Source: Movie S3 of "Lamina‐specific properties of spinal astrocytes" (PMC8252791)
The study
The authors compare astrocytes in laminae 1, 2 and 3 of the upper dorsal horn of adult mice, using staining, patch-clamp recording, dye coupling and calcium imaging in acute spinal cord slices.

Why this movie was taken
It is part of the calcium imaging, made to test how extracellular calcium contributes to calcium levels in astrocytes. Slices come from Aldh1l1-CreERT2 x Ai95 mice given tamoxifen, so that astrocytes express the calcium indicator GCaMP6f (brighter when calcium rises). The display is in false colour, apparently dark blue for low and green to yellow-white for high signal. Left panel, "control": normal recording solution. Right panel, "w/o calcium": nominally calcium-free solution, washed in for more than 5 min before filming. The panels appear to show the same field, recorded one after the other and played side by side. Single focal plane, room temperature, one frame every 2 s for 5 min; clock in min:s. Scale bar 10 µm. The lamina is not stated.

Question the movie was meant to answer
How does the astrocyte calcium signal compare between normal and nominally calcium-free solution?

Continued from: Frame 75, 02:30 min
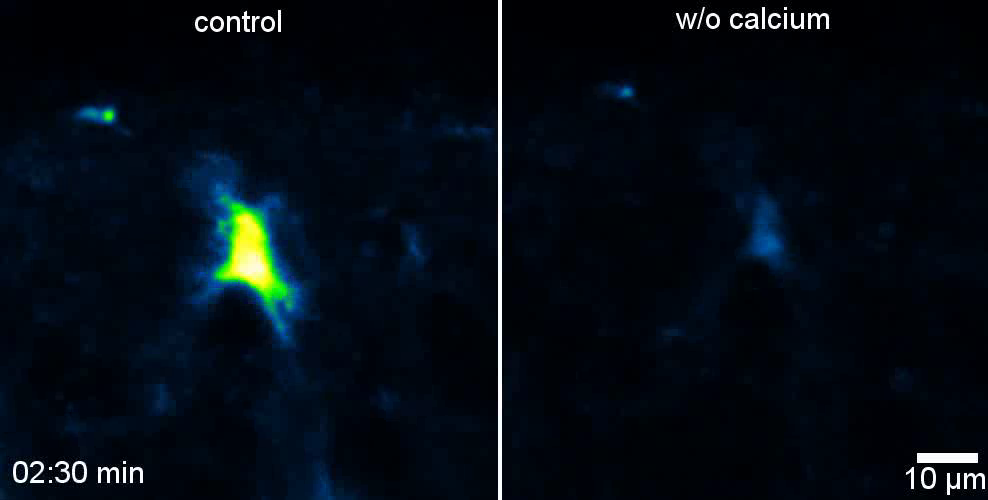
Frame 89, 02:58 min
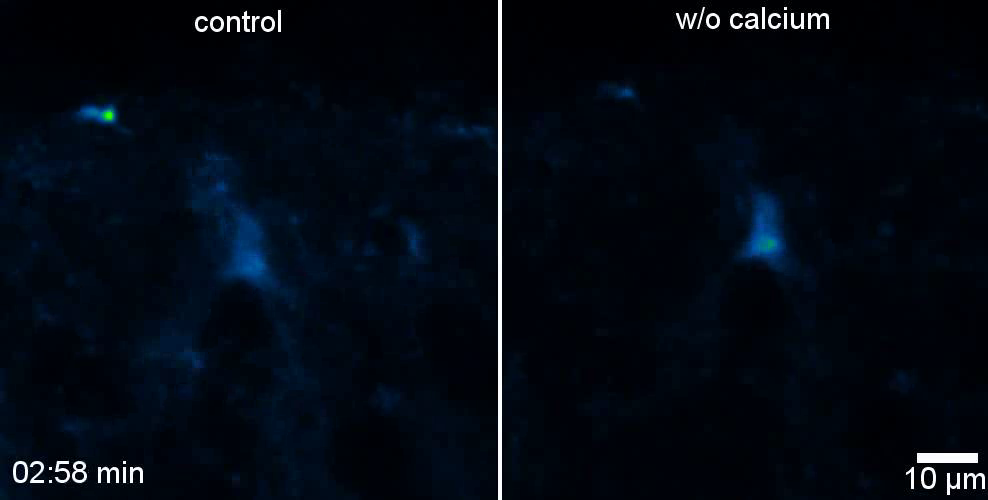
The control astrocyte fires an eighth whole-cell transient only about 10 s after the seventh began, then settles. At 02:34 its soma is still at an intermediate level although the branches have emptied, and it is back near rest by 02:36–02:38, when the far-end tuft and the gap-side branch tip flare. By 02:40 the gap-facing pole is near saturation while the opposite half lags. By 02:44 the whole soma is high and calcium has run about 20 µm down the gap-side branch. This again fits pole initiation and outward regenerative release. The pole is also last to clear, still raised at 02:48, and rests by 02:54 as a separate neuropil process about 25 µm away flares.

Without calcium, the soma holds its slow rise until about 02:46, dips, then climbs again within 2 s to a new level by 02:54, roughly half above rest. The gap-facing pole is strongest and by 02:58 exceeds the control pole's resting level, but the far half rises too. The cell body can therefore raise its calcium as a whole in nominally calcium-free solution, probably from remaining stores, which weakens my case that somatic signalling strictly needs external calcium. The rise is small, lasts many seconds and leaves the branches dim, perhaps because depleted stores or less entry keep it from becoming regenerative.

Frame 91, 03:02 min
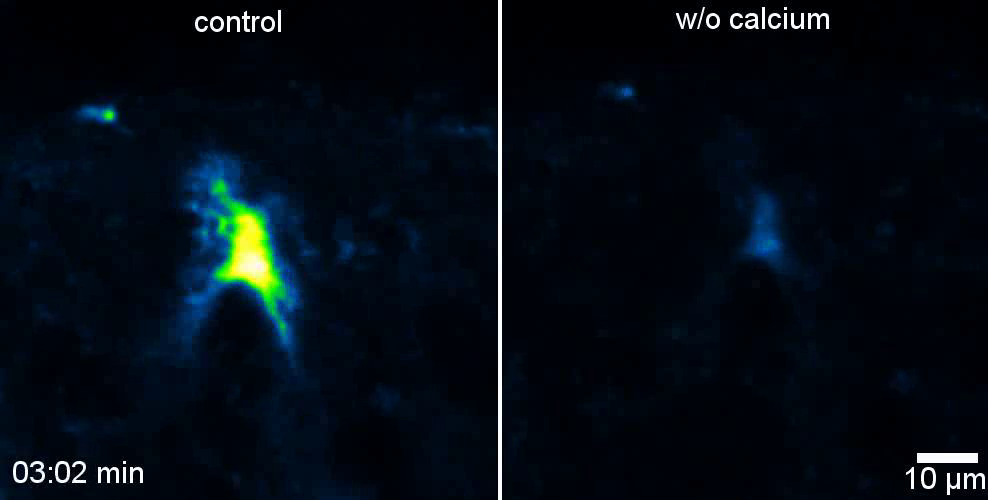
The control astrocyte fires a ninth whole-cell transient, about 20 s after the eighth, and again its gap-facing pole leads. By 03:00 the pole is near saturation while the opposite half of the soma lags and the branches along the gap are still dim. Fine looped processes on the flank are already high, so they are recruited with the soma or just before it; sampling every 2 s cannot order them. By 03:02 calcium fills the soma and far-end stalk and has run more than 10 µm down one side of the gap, more weakly down the other. Spread that fast is probably relayed by successive IP3-driven release rather than diffusion alone.

Without calcium, the rise across the soma is fading by 03:02 and has filled no branches. It is much smaller than control's own half-strength rise at 01:20, so release probably stays below the threshold for regenerative spread, perhaps because stores are poorly filled. Whole-cell events now stand at nine against none.

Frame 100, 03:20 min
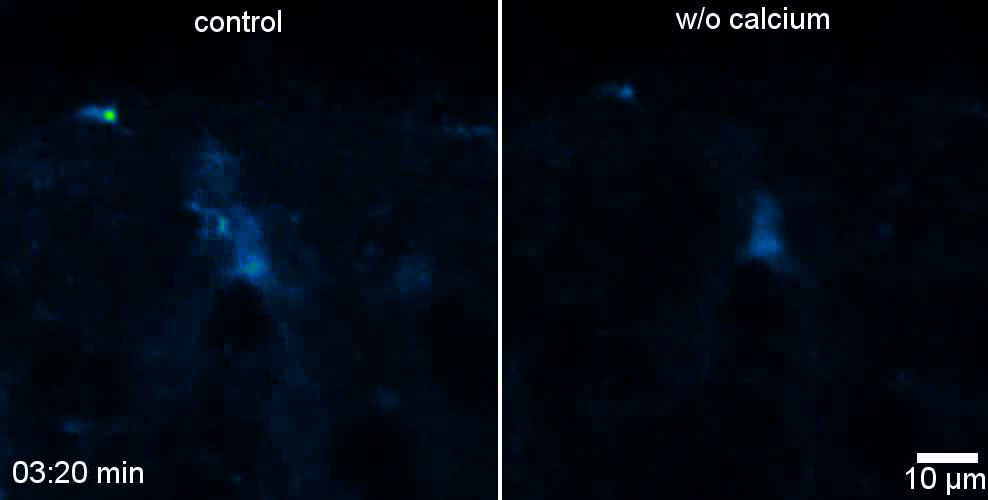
The control astrocyte clears its ninth transient and then fires a tenth about 15 s after it, this time not led by its gap-facing pole. By 03:06 its branches have emptied and the soma is at an intermediate level, nearing rest by 03:08. The looped flank process, however, stays high throughout, until 03:18. With the soma resting beside it, sustained local release is more likely there than diffusion from the soma. At 03:14 the middle and far half of the soma, next to that process, rise while the pole barely changes. By 03:16 the whole soma is high, with a bright tuft about 20 µm along the gap and a dimmer inner branch. Prolonged release in the flank process may have tipped the cell body over threshold, so the pole is probably not its only initiation site, although timing alone does not prove this. By 03:20 the soma is almost at rest.

Without calcium, the soma fades to rest by about 03:08, then brightens slightly again by 03:20, some 20 s after its last rise. It is weak, includes both ends of the cell body and does not reach the branches: ten whole-cell events against none.

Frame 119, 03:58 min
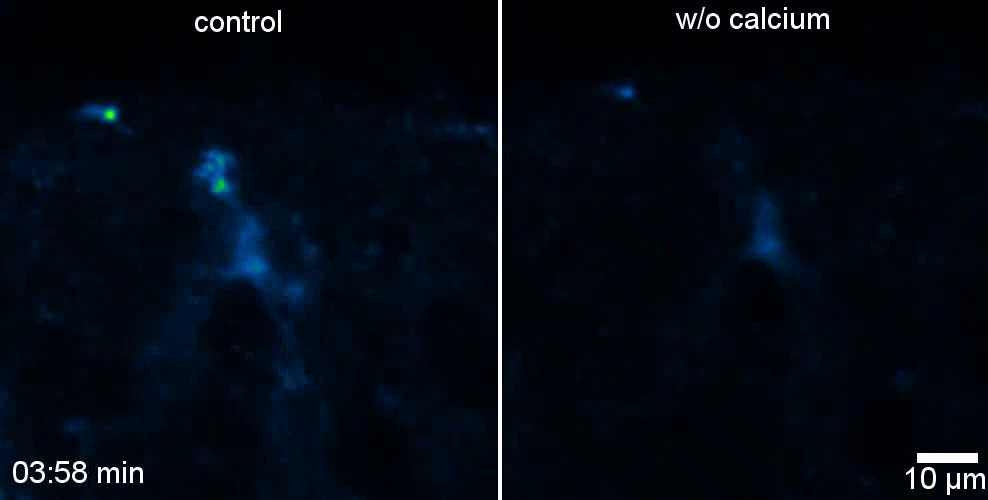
The control astrocyte produces a half-cell event, then its eleventh whole-cell transient. At 03:24 the hotspot across the gap flares, and at 03:26 the gap-facing pole is raised. By 03:32 the pole is near saturation and the branch on the hotspot's side of the gap is filled for about 15 µm, while the soma's far half, its far-end tuft and the long gap-side branch stay dim. The branch joins the soma to the hotspot site, so that site is this astrocyte's own process. The pole can therefore drive one arbor, or be driven by it, without the rest of the cell. That branch stays raised for some 15 s, and at 03:46 the whole soma and far-end stalk fire while the long gap-side branch does not. The two gap-side arbors evidently differ in readiness. The tip of the long branch flares alone at 03:40 and 03:54, and the far-end tuft stays active through 03:58 with the soma near rest, all supporting local release.

Without calcium, the soma returns to rest and a faint spot appears at the matching far-end tuft around 03:32–03:34, largely fading by 03:40. This is probably store-driven release in the same arbor: eleven whole-cell events against none.

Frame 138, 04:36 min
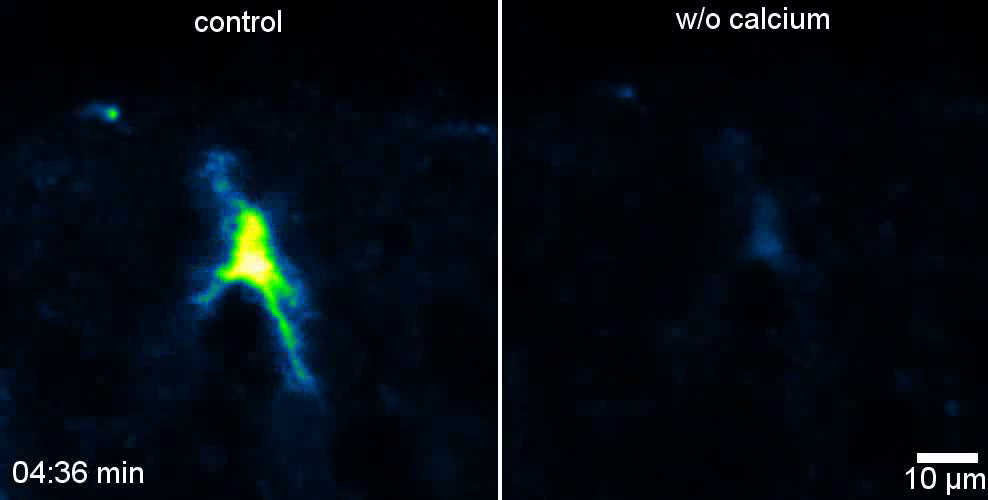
The control astrocyte fires faster, with four whole-cell transients, its twelfth to fifteenth, at 04:04, 04:16, 04:22–04:24 and 04:36. The gap-facing pole rises before the far half at 04:02, 04:14 and 04:34, and it never returns fully to rest between 04:04 and 04:22. Lingering IP3 or calcium there probably shortens the wait to as little as 6 s. Different branches take part each time. A stout branch beside the gap lights at 04:00, before the first. At 04:16 calcium enters both sides of the gap; at 04:24 the far side of the gap is bright while the long gap-side branch stays weak. At 04:28 that branch's tip flares with the soma near rest, and at 04:36 it fills to about 20 µm while only the near part of the opposite side is reached. Prior local release may prime a branch, but the frames may also catch different phases.

Without calcium, a spot on the soma's flank brightens briefly at 04:08, then the soma slowly dims, the paired spots weaken and the far-end tuft rises only faintly. Gradual store depletion or bleaching could explain the decline. The tally is fifteen whole-cell events against none.

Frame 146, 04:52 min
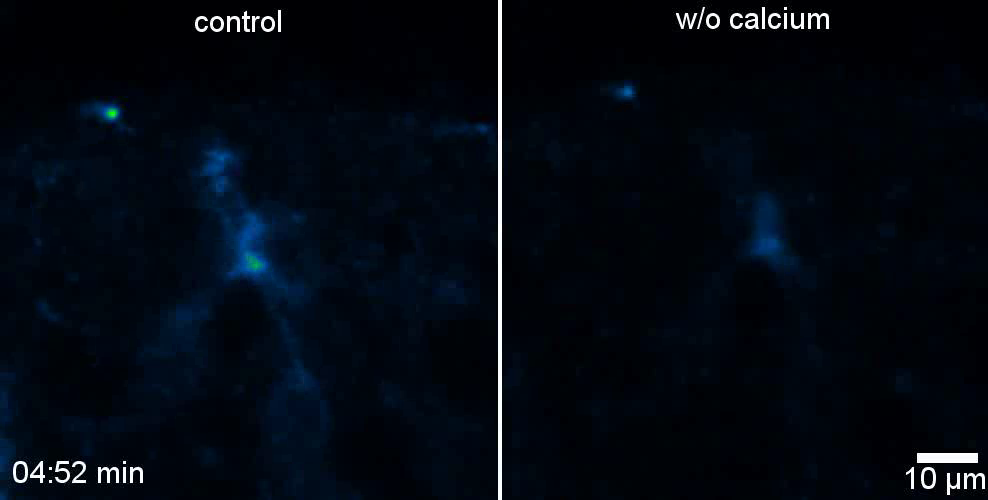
The control astrocyte takes about 16 s to shut off its fifteenth whole-cell transient, with a partial second rise on the way down. At 04:38 the long gap-side branch is already dimming, yet calcium has run roughly 15 µm down the opposite side of the gap. Both arbors therefore join the same event at different times, so I overread the 04:36 frame: phase, rather than selective priming, explains much of that difference.

By 04:40 the branches are nearly empty and the soma is falling, but its gap-facing pole rises again at 04:42 and most of the soma follows by 04:44. The long branch is only weakly raised, most at its tip, and the opposite side stays dim. Lingering IP3 probably reopened some receptors while others were still inactivated, keeping the rebound partial. The pole again clears last, with a small raised spot remaining at 04:52.

Without calcium, the whole soma makes another slow, weak rise, roughly a quarter above rest around 04:42, and settles by 04:48. The paired spots recover slightly, which argues against bleaching alone for their earlier dimming. Fifteen whole-cell events against none.

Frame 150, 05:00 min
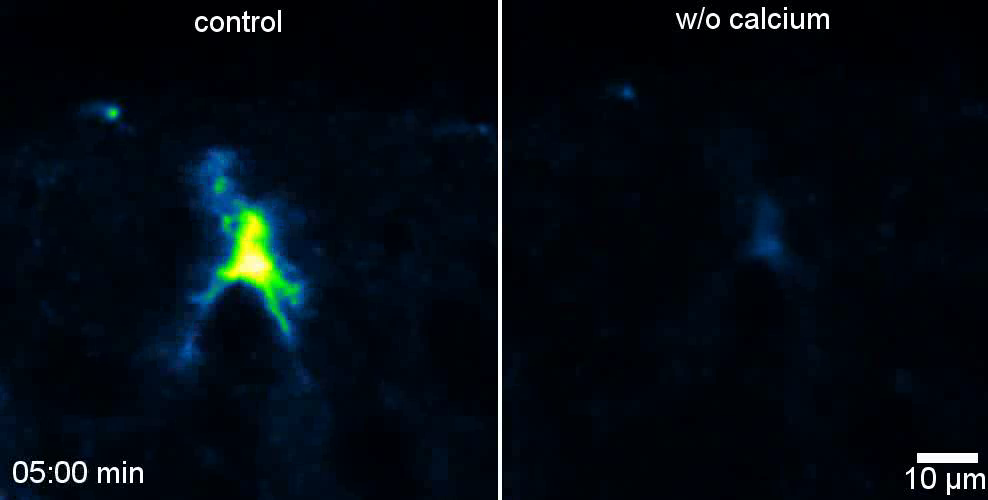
The control astrocyte fires its sixteenth whole-cell transient, about 24 s after the fifteenth peaked, and this time its gap-facing pole does not lead alone. At 04:54 a small focus lights at the soma's opposite end while the pole is barely raised, as a process across the gap flares. A short branch on the other side brightens by 04:56. By 04:58 both halves of the soma surge together, with the branch bases still dim, and by 05:00 calcium fills branches roughly 10 µm down each side. The pole is the usual but not the only starting place: the cell probably has several sensitive release sites whose combined activity reaches threshold.

Without calcium, the soma stays flat and the paired spots weak. Over 5 min, sixteen whole-cell events against none suggests that external calcium sustains global firing, while slow, weak somatic rises and local signals persist. The astrocyte may lack entry or store refilling, but removing calcium also suppresses transmitter release from neurons, so it may lack its stimulus too. One cell, recorded in fixed order, cannot exclude rundown or bleaching.

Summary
A dorsal horn astrocyte fires repeated whole-cell calcium transients in normal solution. It starts near rest (00:02) and reaches sixteen high, whole-soma states between 00:12 and 05:00, at irregular intervals of roughly 6–34 s, with a run of four between 04:04 and 04:36. Most rises take only a few seconds and reach up to about 20 µm into branches beside an unlabelled gap, probably a neuronal soma. Early events are over in about 6 s; some later ones are prolonged by a partial second rise (02:12, 04:44). Weaker events fill only part of the cell (01:20, 03:32). The abrupt rises suggest regenerative, IP3-driven release from the endoplasmic reticulum, ended by receptor inactivation, uptake and extrusion, although the movie does not identify the molecules. The gap-facing pole usually leads (00:28, 01:50, 02:40, 03:00, 04:34) and clears last (01:58), but the soma's other half rose first at 03:14 and both ends were active at 04:56.

In nominally calcium-free solution, the same soma is dimmer. It still makes slow, weak rises across the whole cell body (01:08, 02:22–02:46, 02:54–03:00, 03:20, 04:42), and branches and neuropil flicker locally (01:34, 03:34).

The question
The movie answers partly. Large astrocyte transients are lost in nominally calcium-free solution: none occurs in 5 min, against sixteen in control (01:06, 03:02 and 05:00 show the contrast). The resting soma is also about a third dimmer on the display scale. That difference is less secure, because in control the focal plane seems to drift: the far half of the soma narrows and dims until it rests about as dim as it does without calcium. External calcium therefore probably supports global firing, and perhaps the resting level. The slow somatic rises show that calcium signalling is reduced rather than abolished. In cultured spinal astrocytes, stores still release calcium in calcium-free solution, and depleted stores open STIM–Orai entry [PMC4886427], so poor refilling is plausible here. The movie cannot separate blocked entry from emptied stores, or from reduced transmitter release by neurons, which also needs external calcium. It shows one cell with no return to normal calcium, so rundown or bleaching between recordings could contribute, although the complete loss of large events makes focus alone unlikely.

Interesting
First, the gap-facing pole leads most events and sometimes fails to recruit the rest of the cell (00:48, 03:32). It may hold sensitive release sites facing a neuron. I am fairly confident of the bias, but not of its cause. Faster imaging, a neuronal marker and local IP3 uncaging at each pole would test it.

Second, branches act as partly separate compartments: calcium moves outward as the inner branch dims (01:08, 02:08), the far-end tuft refires with the soma at rest (01:40), and one gap-side arbor can fill without the other (03:32). Local release is likely, though overlapping neighbouring processes could mislead. Filling one cell with dye and imaging in 3D, with and without IP3 receptor type 2, would help.

Third, without calcium the soma rises slowly and weakly at least five times, for several to about 20 s, while nearby neuropil stays unchanged. Store release may continue below the threshold for a full event. Longer recordings with a chelator, SERCA block and calcium restoration would distinguish store release, residual entry and lost neuronal drive.

